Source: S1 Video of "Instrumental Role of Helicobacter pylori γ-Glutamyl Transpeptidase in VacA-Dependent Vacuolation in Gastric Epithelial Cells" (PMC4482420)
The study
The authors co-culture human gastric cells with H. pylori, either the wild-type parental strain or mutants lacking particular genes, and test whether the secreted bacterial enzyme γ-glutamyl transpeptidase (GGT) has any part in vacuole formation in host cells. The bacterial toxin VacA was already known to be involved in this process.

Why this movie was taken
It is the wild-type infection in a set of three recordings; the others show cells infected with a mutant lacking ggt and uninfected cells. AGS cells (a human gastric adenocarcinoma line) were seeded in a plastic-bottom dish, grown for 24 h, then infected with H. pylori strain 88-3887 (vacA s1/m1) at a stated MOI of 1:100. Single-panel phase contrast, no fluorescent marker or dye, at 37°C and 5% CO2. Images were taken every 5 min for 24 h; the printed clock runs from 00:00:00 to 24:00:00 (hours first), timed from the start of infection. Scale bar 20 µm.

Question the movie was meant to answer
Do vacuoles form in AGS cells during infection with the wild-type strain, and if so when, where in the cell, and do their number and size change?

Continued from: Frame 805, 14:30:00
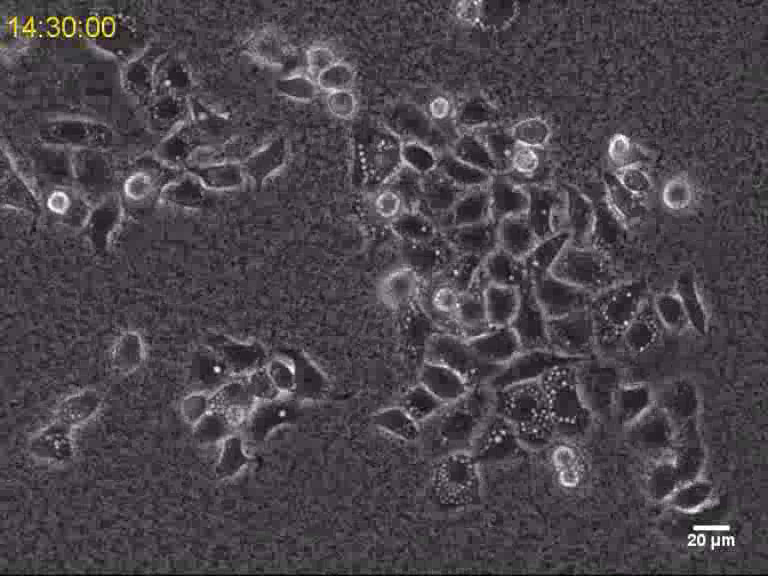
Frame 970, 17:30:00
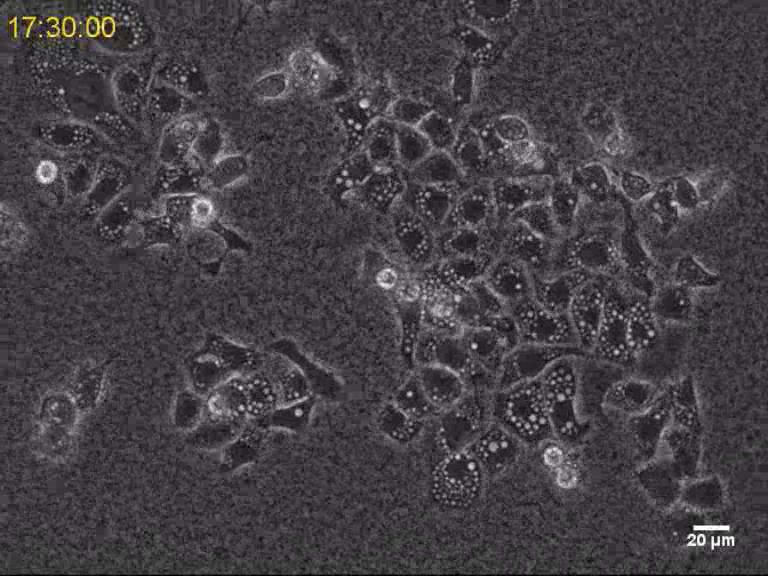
The AGS cells shift from patchy to widespread vacuolation. Small, round perinuclear vesicles appear in most cells of the central island and many of the left island, including neighbours that were uniformly dark at 14:30, with the broadest spread after about 16:00. Uneven timing thus explains much of the earlier patchiness, though some lower-right and isolated cells still show few or none.

The largest vacuoles measure about 4 µm in the two adjoining lower central cells and about 5 µm in the cell below them. The right-hand adjoining cell goes from a dense field to fewer, larger vacuoles, suggesting fusion as well as osmotic swelling, although no merger is resolved. This fits VacA action on late endosomes with ammonium trapping; GGT's contribution remains untested here.

Both newly rounded cells probably divided, becoming pairs by about 15:30 (right edge) and 16:00 (left margin). No further division is visible after that, although one came every hour or so before, so proliferation falls off as vacuoles spread. Postmitotic spreading also falters: the left-margin daughters are still round at 17:30, and the pair below the central island, round for four hours, now looks more like distressed or dying cells than slow readhesion. The contracted left-island sphere stays single.

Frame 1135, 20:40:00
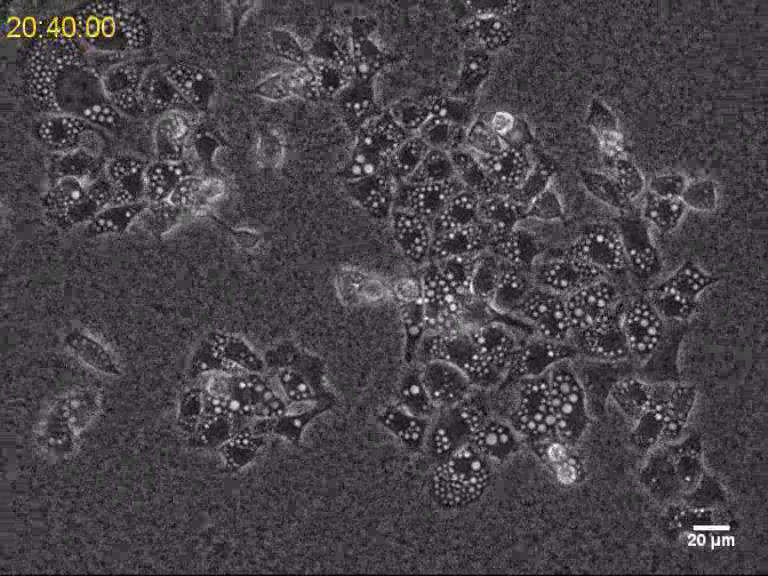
The AGS cells now enlarge the vacuoles they already have, and some of the late responders join in. Nearly every cell of the central, left and lower-left islands holds bright, round vacuoles packed around a dark nucleus, and lower-right cells that were nearly clear at 17:30 now have them too. This supports uneven timing over lasting resistance, though a few flat or crawling cells at the right margins remain sparse.

Growth is gradual. The largest vacuoles reach about 5 µm in the two adjoining lower central cells and about 6 µm in the cell below, up from about 4 and 5 µm. The two cells press so closely that their vacuole fields seem to merge, but short lengths of the boundary stay visible above and below, so they remain separate cells. Continued osmotic swelling plus vacuole fusion probably coarsens the population, but no merger is resolved.

Vacuolation has not caused widespread detachment, yet no new division is seen in these three hours. Both bright spheres on the left island dull and flatten by about 19:05, and one cell of the isolated lower-left pair moves away as a spindle, so vacuole-bearing cultures still adhere and migrate. One left-margin daughter, round since 16:00, comes to lie against a pale, poorly spread body by about 19:30. The pair below the central island remains round.

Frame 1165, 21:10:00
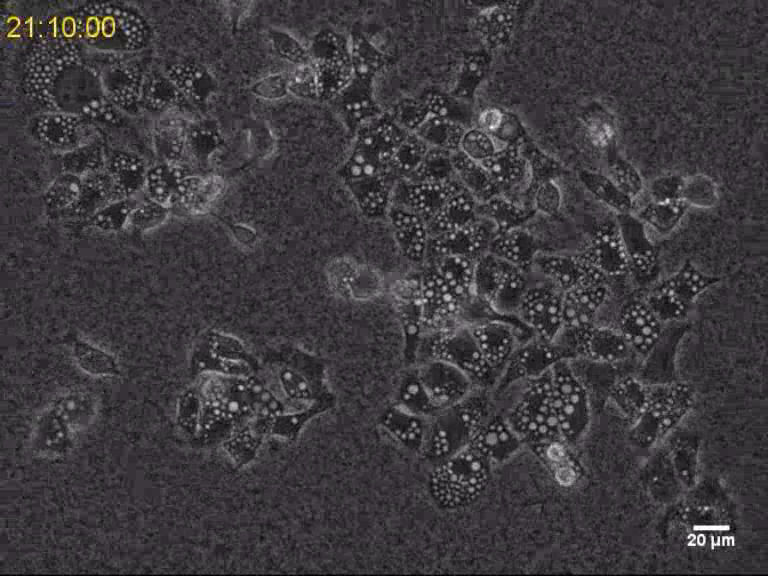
The AGS cells are holding their vacuoles rather than visibly enlarging them: the largest, in the cell below the two adjoining lower central cells, stays near 6.5 µm, those in the two cells stay near 5 µm, and most of the sheet keeps the same perinuclear crowding. Half an hour is probably too short to resolve further osmotic swelling at this stage, or water entry may be slowing; these frames cannot tell which. Vacuoles shift relative to one another as cells change shape, but no fusion is resolved.

Cell shape changes faster. Beside the bright sphere on the upper central island, a vesicle-bearing cell draws into a sharply bordered oval by about 20:55, and a triangular cell at that island's right edge becomes oval over the same period. On the left margin, the round daughter lying against the pale body loses its bright ring and darkens, leaving one lobed outline with a small vesicle cluster beside a dark area by 21:10; late spreading is the simplest reading. Actomyosin contraction and loosened adhesion could produce the two ovals; mitotic entry or early injury is possible, but no division or lysis is seen. The sheet otherwise remains attached, so extensive vacuolation is still compatible with adhesion.

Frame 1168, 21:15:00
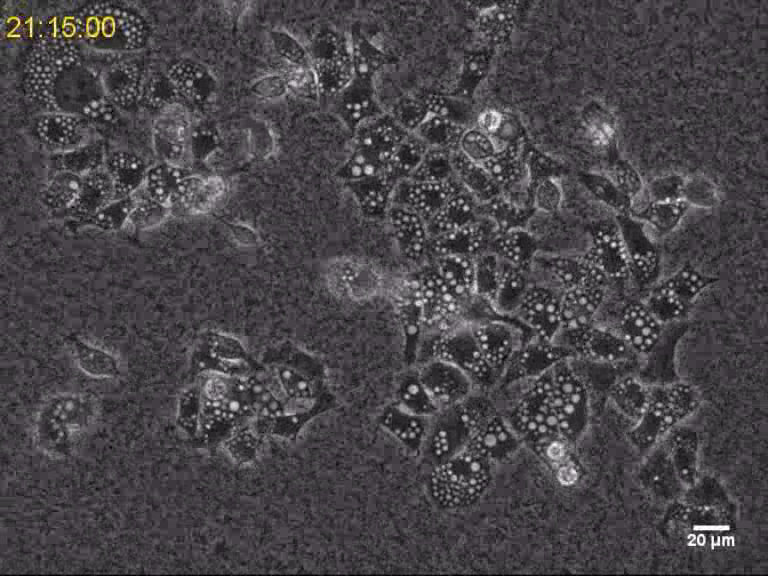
The AGS cells are essentially unchanged over these 5 minutes. The two adjoining lower central cells and their neighbours keep the same crowded perinuclear vesicles at similar sizes, as expected if osmotic swelling of late endosomes is slow, and no fusion is resolved.

No clear shape change stands out either. The pale body on the central island's left margin keeps its lobed outline, with the small cluster of vesicles still beside a darker area that is probably the nucleus, so it is neither respreading nor lysing at a visible rate. A pale cell in the left island shows a clearer oval border, but fine detail sharpens across the whole field between these two frames, so contraction cannot be inferred. The oval cell beside the upper sphere remains rounded and undivided. Tension and adhesion, like vacuole volume, are therefore steady on this short timescale.

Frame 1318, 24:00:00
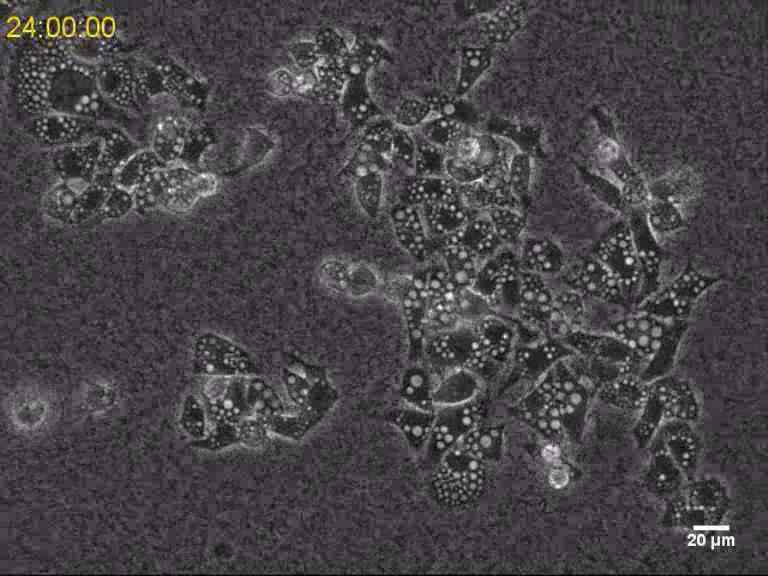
The AGS cells end the 24 h in sustained vacuolation: most still hold round, perinuclear vacuoles, with the largest near 6-6.5 µm, no larger than at 21:10. More cells now contain vacuoles of 4-5 µm or more, while the number of bright spots across the field has levelled off since about 20 h. The two adjoining lower central cells narrow together into a triangle with fewer resolved vacuoles. Fusion could contribute, but reshaping and overlap could also explain the lower count. Swelling therefore seems to be slowing, perhaps as osmotic entry approaches balance with membrane tension or fluid loss.

The sheet stays largely attached while its contacts change, opening a cell-free gap along the central island's right side. No division is seen. The oval cell beside the upper sphere stays rounded until at least 23:35 without dividing, which weakens mitotic entry, and the triangular cell becomes spindle-shaped. The left-margin cell keeps a lobed outline, sharply bordered at 22:40. Both isolated lower-left cells contract into hazy, haloed bodies, suggesting weakened adhesion or injury.

The movie thus shows progressive wild-type-associated vacuolation; testing GGT's contribution requires the mutant and uninfected recordings.

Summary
AGS cells take up material into endosomes. From other work, VacA forms anion channels in late endosomal membranes; chloride entry supports V-ATPase proton pumping, weak bases such as ammonia are trapped as ammonium, and water follows [PMC4926140]. GGT and urease could both supply ammonia.

For about 10 h the cells crawl, exchange contacts and divide without definite vacuoles, although a few carry granules, one from the start. Meanwhile the bacteria between them increase from scattered rods to a dense carpet by about 12 h. From about 10:45-11:50, bright granules cluster in several cells of separate islands. By 14:20 some cells hold dense perinuclear fields of round vesicles up to 3-4 µm, and after 16:00 vacuolation spreads through most of the sheet. The largest vacuoles reach about 5 µm at 17:30 and 6-6.5 µm from about 20:40 to 24:00, while late responders at the lower right fill in. Fewer, larger vacuoles in some cells suggest fusion, though no merger was resolved. No new division is visible after about 16:00. Most cells remain attached at 24 h, but some are rounded or hazy, suggesting injury.

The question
Yes: vacuoles form in AGS cells during wild-type infection. Probable early ones appear around 11-12 h, convincing ones by 14:20, and most cells have them by 17:30. They lie in the cytoplasm, mainly around the nucleus, and increase in number, in size and in the fraction of cells affected; number and maximum size level off after about 20-21 h. The frames at 00:00, 04:10 and 10:20 against 17:30 and 24:00 show this best. Onset is less exact because small granules are ambiguous. In the companion recordings, uninfected cells stay free of such vacuoles for 24 h, so infection is needed; cells with the ggt mutant also form vacuoles, but many there still hold few or none at 24 h. That makes GGT unnecessary for vacuolation and is compatible with its adding to it, but these are single fields without a reliable count. The movie does not identify the compartment or show that VacA causes it.

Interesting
1. Vacuoles appear only after 10-12 h, as the bacterial carpet closes, although added VacA acts within a few hours in other work [PMC4926140]; onset then varies by hours between neighbours. Bacterial growth could set the common delay, and toxin uptake, bacterial contact or cell-cycle stage the differences. The delay and asynchrony are clear; their causes are not. Varying the starting bacterial number, with labelled VacA and a cell-cycle reporter, would test this.

2. Vacuole patterns differ at 24:00: the large cell of the upper left island has many small, similar vacuoles, while the two adjoining lower central cells have fewer, larger ones. Differences in endosome fusion, perhaps through Rab7 or PIKfyve, could explain this, though one earlier study reports that VacA vacuolation does not depend on late endosomal SNAREs (cited in PMC4926140). The contrast is clear, the mechanism a guess. Rab7 and LAMP1 imaging with fusion or PIKfyve perturbation would help.

3. Granule-bearing cells can divide (the isolated lower-left cell, by 13:30), but no division is seen after about 16:00, while uninfected cells keep dividing to 24 h. The last daughters also spread poorly: the pair below the central island stays round from about 13:15 to 24:00. Vacuolation, glutamine or other nutrient loss, or bacterial crowding could stop the cycle. The halt in this field is fairly secure; its cause is open. Lineage counts in all three conditions, death dyes and glutamine add-back would tell.

